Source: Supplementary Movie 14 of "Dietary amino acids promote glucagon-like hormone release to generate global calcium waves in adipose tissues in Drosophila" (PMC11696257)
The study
The authors image calcium in the fat body of Drosophila, and in the neurosecretory cells that make adipokinetic hormone (AKH, the fly functional counterpart of glucagon), and test how food affects them.

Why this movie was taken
To watch the AKH-producing cells (APCs) in freely behaving first-instar larvae, starved for 6 h on agarose and then moved to a test food. Top row: starvation to 5% sucrose. Bottom row: starvation to 10% Tryptone (protein-rich). Akh-Gal4 drives GCaMP5G (green, brighter when calcium rises) and mRuby3 (red, calcium-insensitive reference). The right column is labelled Ratio, presumably green over red, in false colour with no printed scale. An extended-depth-of-field microscope limits errors from movement in depth. The clock runs 00:00 to 04:10, apparently min:s, about 1 s per frame. Whether the clip includes time before the transfer is not stated. The scale bar's length is not given for the movie (25 µm in the matching figure).

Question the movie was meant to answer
Does calcium in the APCs change after the food change, in which direction and when, and does it differ between the two foods?

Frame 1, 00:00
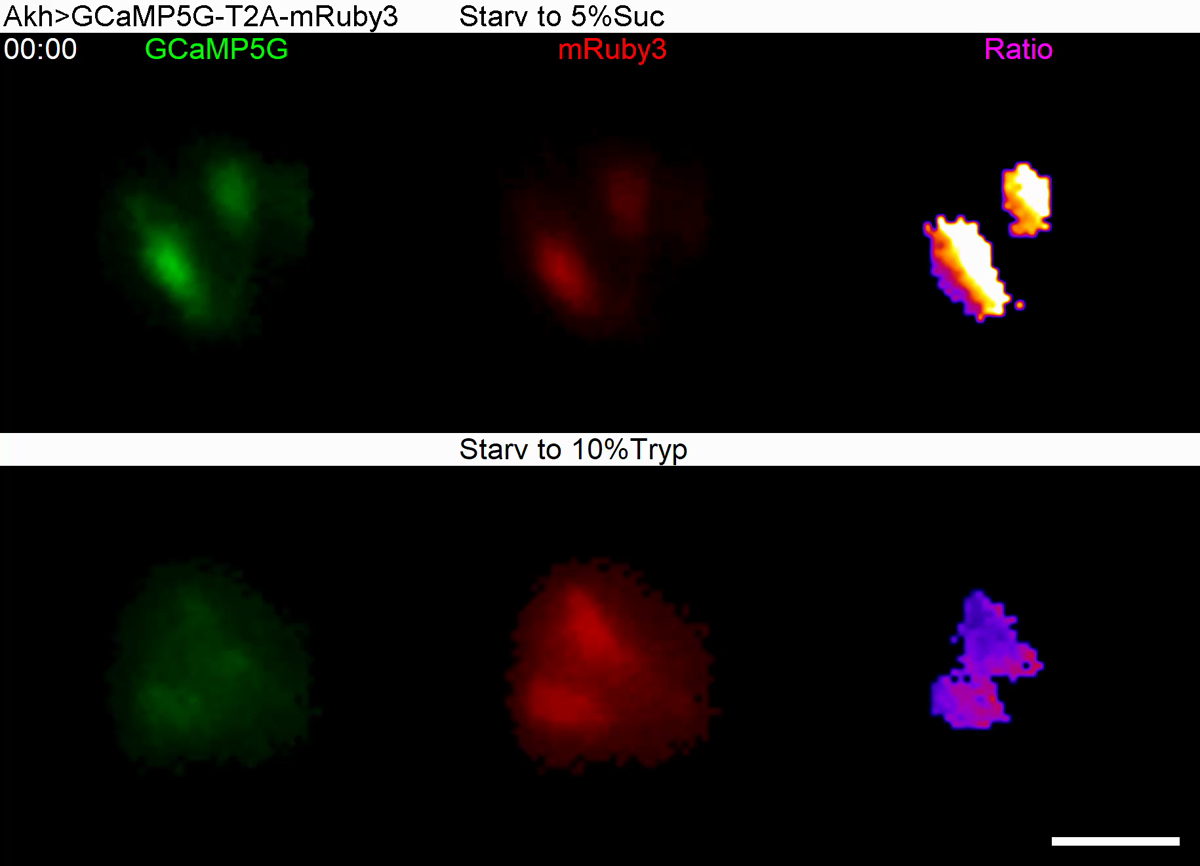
The AKH-producing cells are neuroendocrine cells of the corpora cardiaca, a pair of small lobes in the ring gland beside the aorta and foregut. Their calcium links nutrient state to hormone output: in dissected glands, low sugar raises their calcium and high sugar lowers it, probably through ATP-sensitive potassium channels, which supports calcium-triggered fusion of AKH granules (PMC8733639). AKH then acts on the fat body to mobilise stored lipid; whether it also drives glycogen breakdown is disputed. After 6 h without food this arm should be engaged, and the experiment asks whether sugar and protein push it in different directions.

The two larvae, however, start in very different states. In the sucrose larva, both cell groups, probably the two lobes, have high calcium: GCaMP5G is strong relative to mRuby3, and the ratio reaches the top of its scale over much of each group. The graded ratio across the larger group may reflect cell differences or slight channel misalignment as the larva moves. In the tryptone larva, mRuby3 shows that the cells express the reporter well, yet GCaMP5G is dim and the ratio low throughout, so calcium is low there.

Since the transfer time is unknown, this contrast could reflect food already sensed, individual variation, or a phase of ongoing calcium fluctuations. One frame cannot separate these.

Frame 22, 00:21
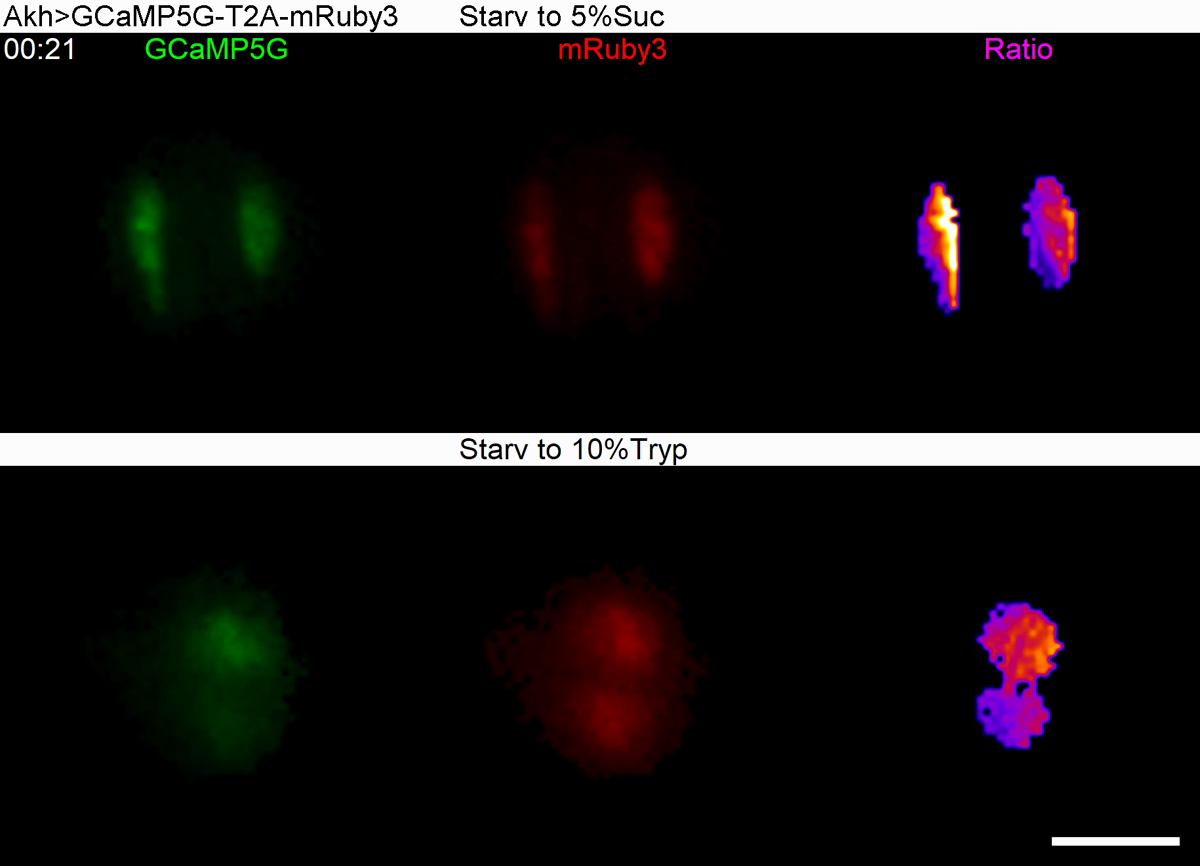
The AKH cells of the sucrose larva did not hold their opening peak. The ratio roughly halved within one second, as GCaMP5G fell by about 40% and mRuby3 by about 12%. A fall that fast could be the end of a burst, with calcium channels closing and pumps clearing calcium, but a single high frame may also be movement-distorted. Both lobes then read mid-range, dip further around 14 s, and recover from 18 s. By 21 s one lobe is high again: its GCaMP5G is strong although its mRuby3 is weaker than its partner's. The brightest strip follows the same edge in both lobes, however, so part of that gradient is probably channel misalignment.

The tryptone larva's cells stay mostly low, with small local rises, until one lobe becomes moderately higher at 21 s while the other remains low. The lobes may therefore fire partly independently, but that rise needs to persist to count. Even without the opening frame, calcium reads higher in the sucrose larva for most of this stretch, so the larvae do seem to begin in different states. Neither shows a sustained food response yet.

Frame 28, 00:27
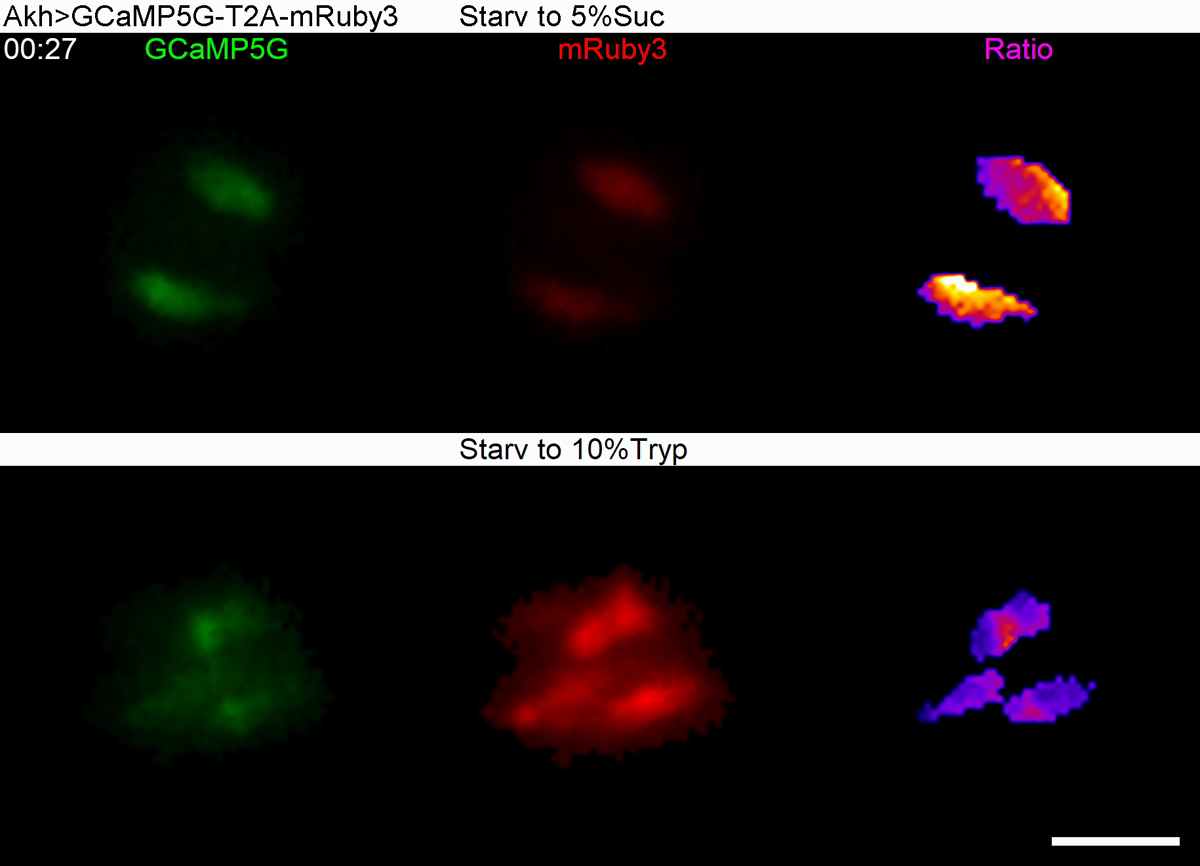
Neither set of AKH cells has settled into a food response. In the sucrose larva the ratio stays high along part of one lobe for a few seconds, drops in both lobes by 25–26 s, then jumps in both at 27 s, with what is probably the same lobe again the higher. A synchronous rise would fit shared excitation, but GCaMP5G hardly brightens at that last step while mRuby3 dims. Since mRuby3 does not sense calcium, much of this jump probably comes from the larva turning between or during exposures. The persistent difference between lobes is better supported than any single peak.

In the tryptone larva, the one-lobe rise at 21 s is gone one second later and calcium stays low, apart from a small local increase at 27 s. That rise therefore failed the persistence test, and my suggestion that the lobes fire independently is weakened. The sucrose larva still has the generally higher ratio, but neither larva shows a sustained change.

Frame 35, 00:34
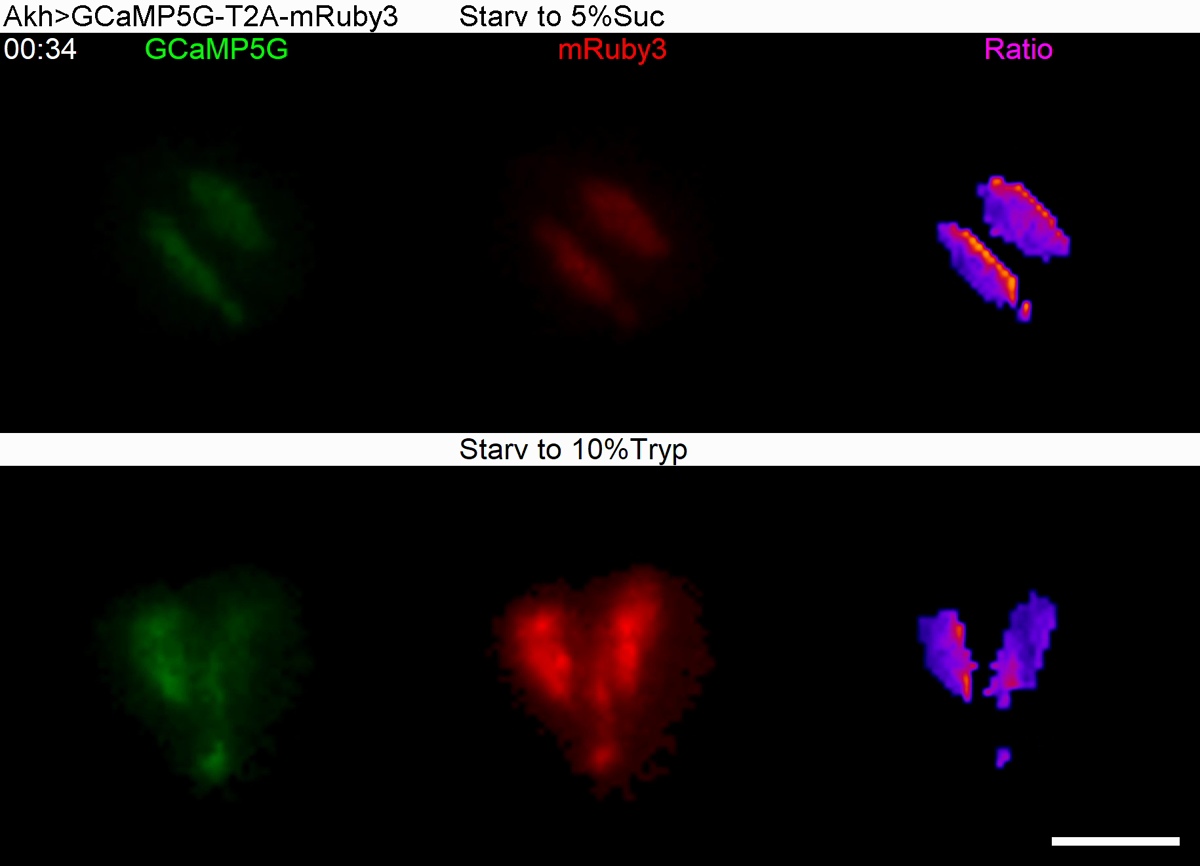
The AKH cells still show no sustained food response. In the sucrose larva, the jump at 27 s was gone a second later. One lobe then spiked at 30 s and again at 33 s, and by 34 s the ratio is low through most of both lobes, leaving a thin high strip along the same side of each. Real calcium transients this brief are possible, but that shared edge points to channel misalignment as the larva turns, since a cell has no reason to confine calcium there. My claim of a persistent difference between lobes was too strong: at 32 s the other lobe was the higher one.

The tryptone larva's calcium stays low, with brief local rises at 29 and 32 s. As it turns, mRuby3 resolves two lobes converging in a V, with a small spot at the tip that is probably a process or outlying cell. GCaMP5G is slightly stronger in one lobe, but most of its ratio remains low. The gap between larvae has therefore narrowed, mainly because the sucrose larva's ratio dropped.

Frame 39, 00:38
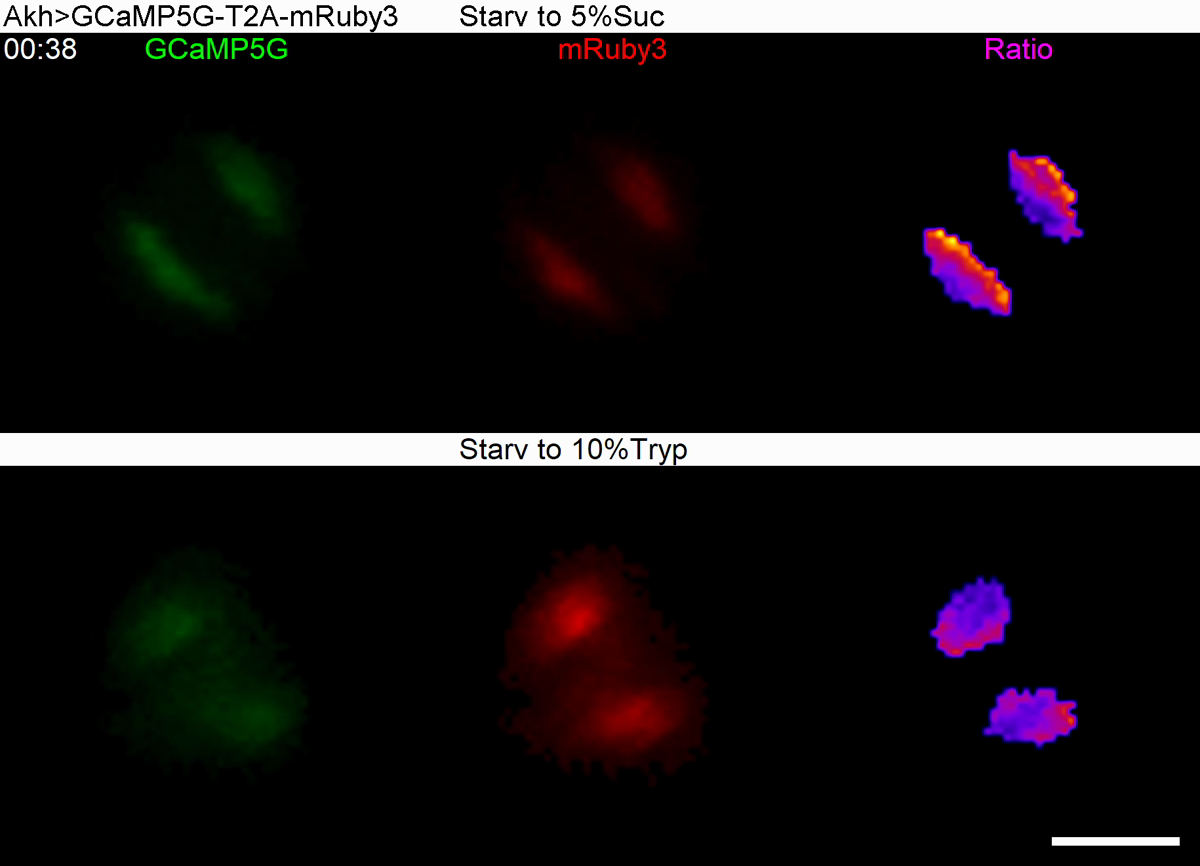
The AKH cells still show brief fluctuations on top of no clear food response, and in the sucrose larva they ride on a level lower than at the start. From 35 to 37 s one lobe has the higher ratio, with GCaMP5G slightly stronger than in its partner while mRuby3 is similar or weaker. By 38 s the partner has risen too and the difference is small. A modest rise in one lobe followed by the other would fit a shared drive reaching unequally excitable cells, but the change is no larger than the usual second-to-second scatter, and the highest values still hug the same edge of both lobes, so movement could produce it. Across the 30s of seconds the ratio averages about a fifth below that of the first 10 s, which would fit excitation slowly waning.

The tryptone larva's calcium returns to low after each rise. One lobe looks raised at 35 s, when its mRuby3 is dim and only a small patch is measured. Calcium reads low at 36 s as the turning body brings the lobes together in projection, rises locally at 37 s, then eases again by 38 s. With its lobes this mobile, single-second peaks are weak evidence of AKH-cell firing; the generally low level is the firmer finding.

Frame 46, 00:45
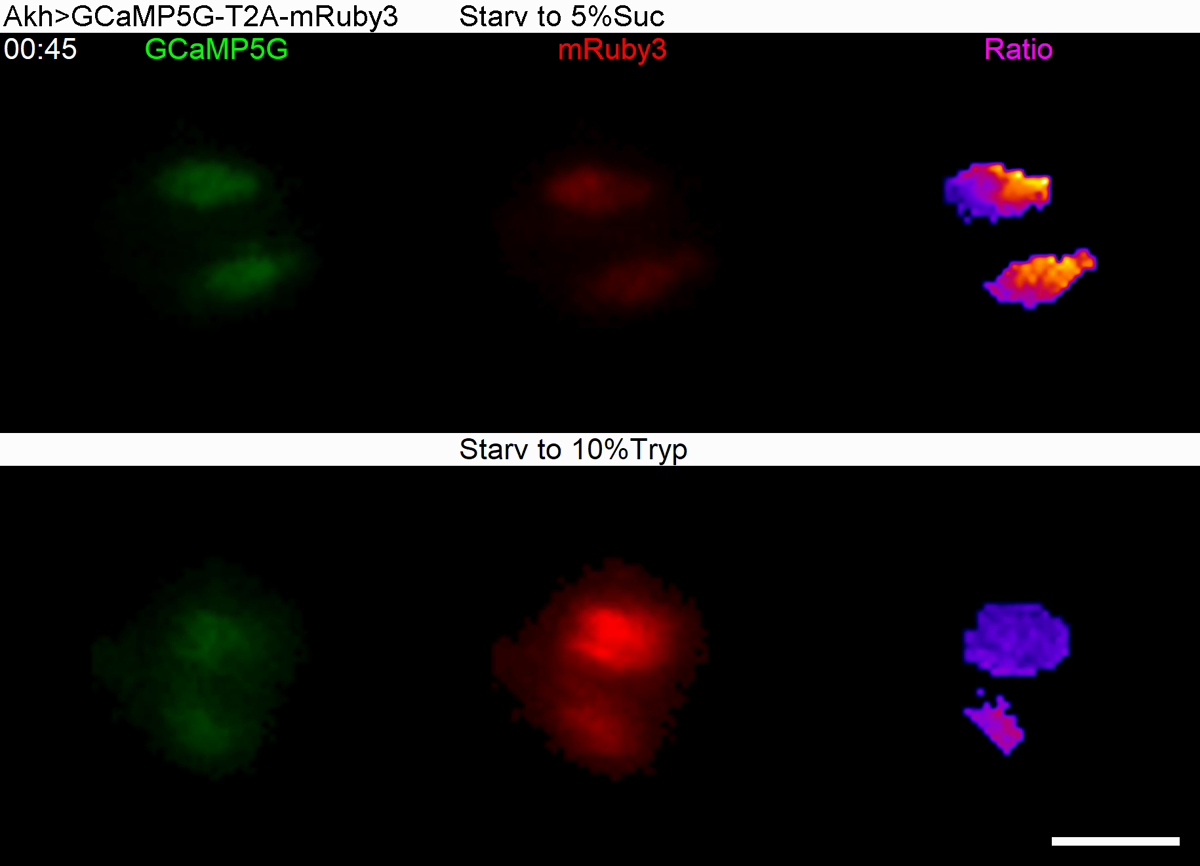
The sucrose larva's AKH cells still fluctuate on a slowly falling level, but at 45 s both lobes may carry a real calcium rise. GCaMP5G is strong in both while mRuby3 is weaker, and the high ratio fills most of one lobe instead of only its edge. That would fit shared excitation opening calcium channels in both lobes, yet it strengthens within a second as the larva turns sharply. In the other lobe GCaMP5G is displaced from mRuby3 toward the high-ratio end, so misalignment contributes there. The rise needs to persist to count. Before it, both lobes had dropped at 39 s, and the higher ratio then moved from one lobe at 40 s to the other at 42 s, so no lobe is consistently the more active.

The tryptone larva's calcium stays low, including where mRuby3 is strongest. Its moderate reading at 44 s coincides with the lobes overlapping, and a second later the larger lobe is uniformly low, so there is still no protein response.

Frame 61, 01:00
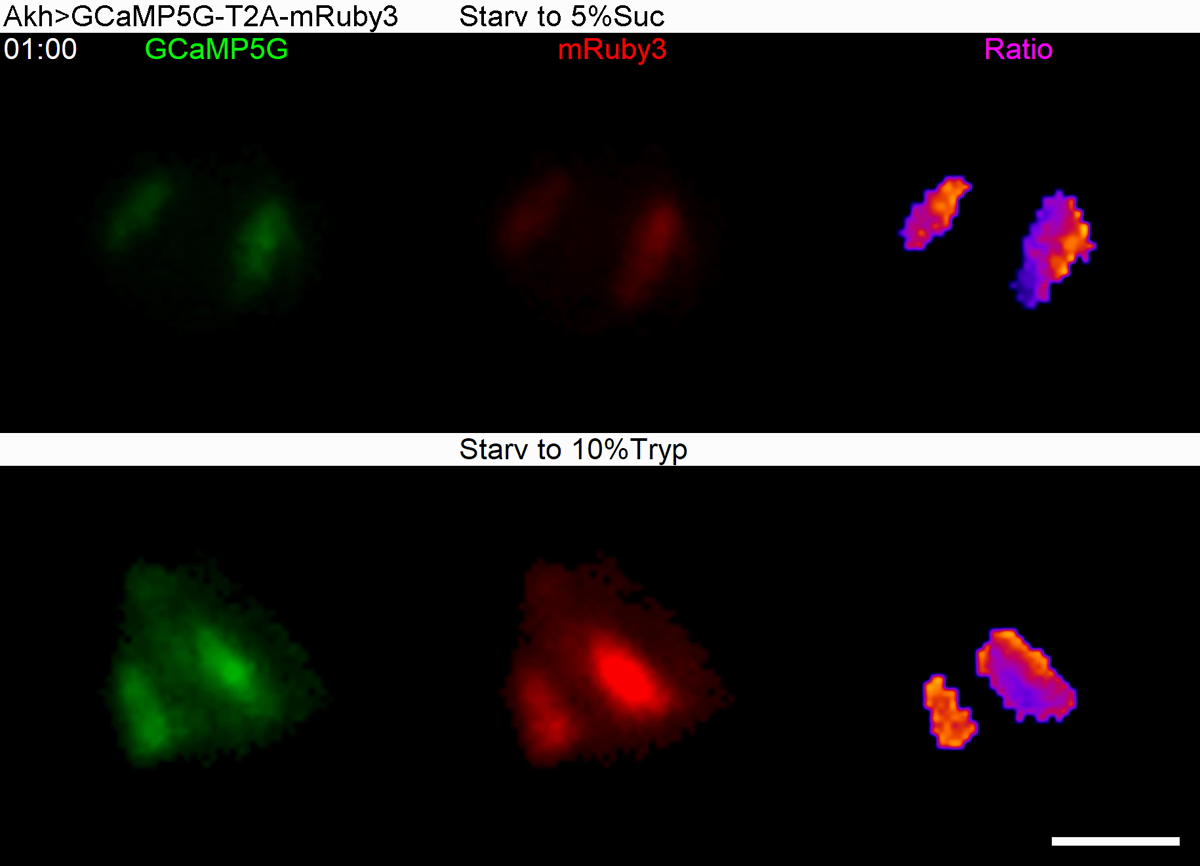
The tryptone larva's AKH cells have now probably begun a real calcium rise, the first here to outlast single-second flicker. Through 49 s the ratio stays at its early level; from 50 s it is raised, though one lobe is high at 50 s and the other at 51–54 s, an exchange that movement could produce. From 54 s both are generally raised, and by 55–60 s the ratio averages nearly twice its early level. At 60 s mRuby3 is about as strong as at 45 s, yet GCaMP5G is clearly brighter, so motion or reporter amount alone cannot explain it. The smaller lobe is high throughout; the larger is high mainly along one edge, where misalignment may contribute.

Amino acids may be exciting the cells and opening calcium channels: glycine or threonine have been reported to stimulate larval AKH cells (PMC13376891), and protein stimulates glucagon secretion in mammals. An unrelated burst remains possible after only about 10 s, and hormone release is not visible.

The sucrose larva's rise at 45–46 s failed its persistence test, being gone at 47 s. Under its flicker, calcium has been slipping: from 45 to 60 s the ratio averages about 30% below that of the first 10 s, and GCaMP5G has lost proportionally more than mRuby3. The modest rise at 60 s came as the larva turned.

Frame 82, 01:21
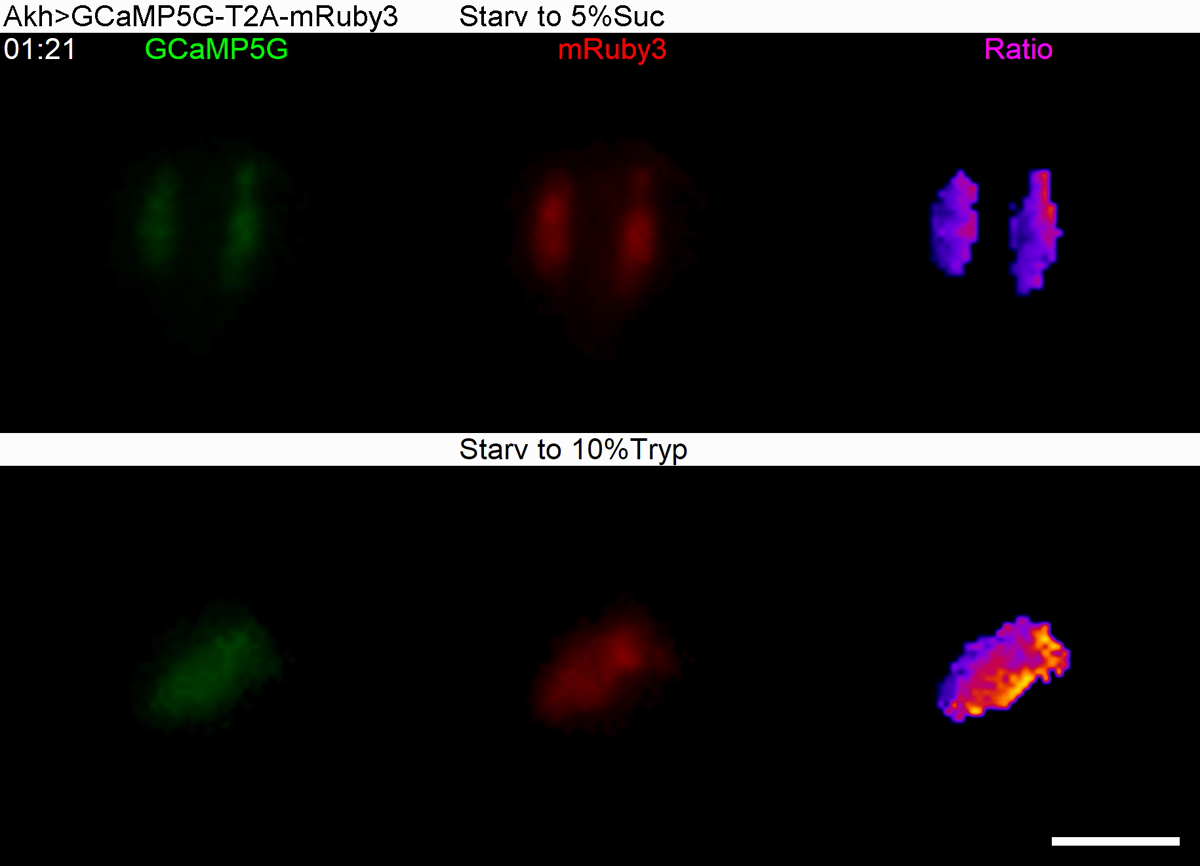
The two sets of AKH cells have now moved in opposite directions. In the sucrose larva, the slow slide steepens: over about 10 s the ratio falls to roughly half its value at 60–66 s, reaching its lowest level so far at 72–78 s. GCaMP5G drops by about half while mRuby3 is unchanged, so reporter loss cannot explain it. Both lobes fall over the same stretch, which fits a shared inhibitory signal or sugar sensing that reduces calcium entry. From 79 s the cells regain some of the loss, so the deepest suppression has not yet been held.

The tryptone larva's rise has passed its persistence test. Both lobes are high at 61 s and again around 70–71 s, when most of their area is high. The ratio then sags to an intermediate level from 74 s, touching the early low level for single seconds at 75 and 79 s, while mRuby3 also dims. This looks like maintained excitation with fluctuations on top, possibly amino acid-driven, although second-to-second scatter is proportionally as large in the sucrose larva, so individual peaks need not be bursts. At 81 s the lobes merge in projection and the highest values follow one edge, so that reading is weaker.

The opening contrast has reversed, but with one larva per food and unknown transfer times, diet remains only the probable cause.

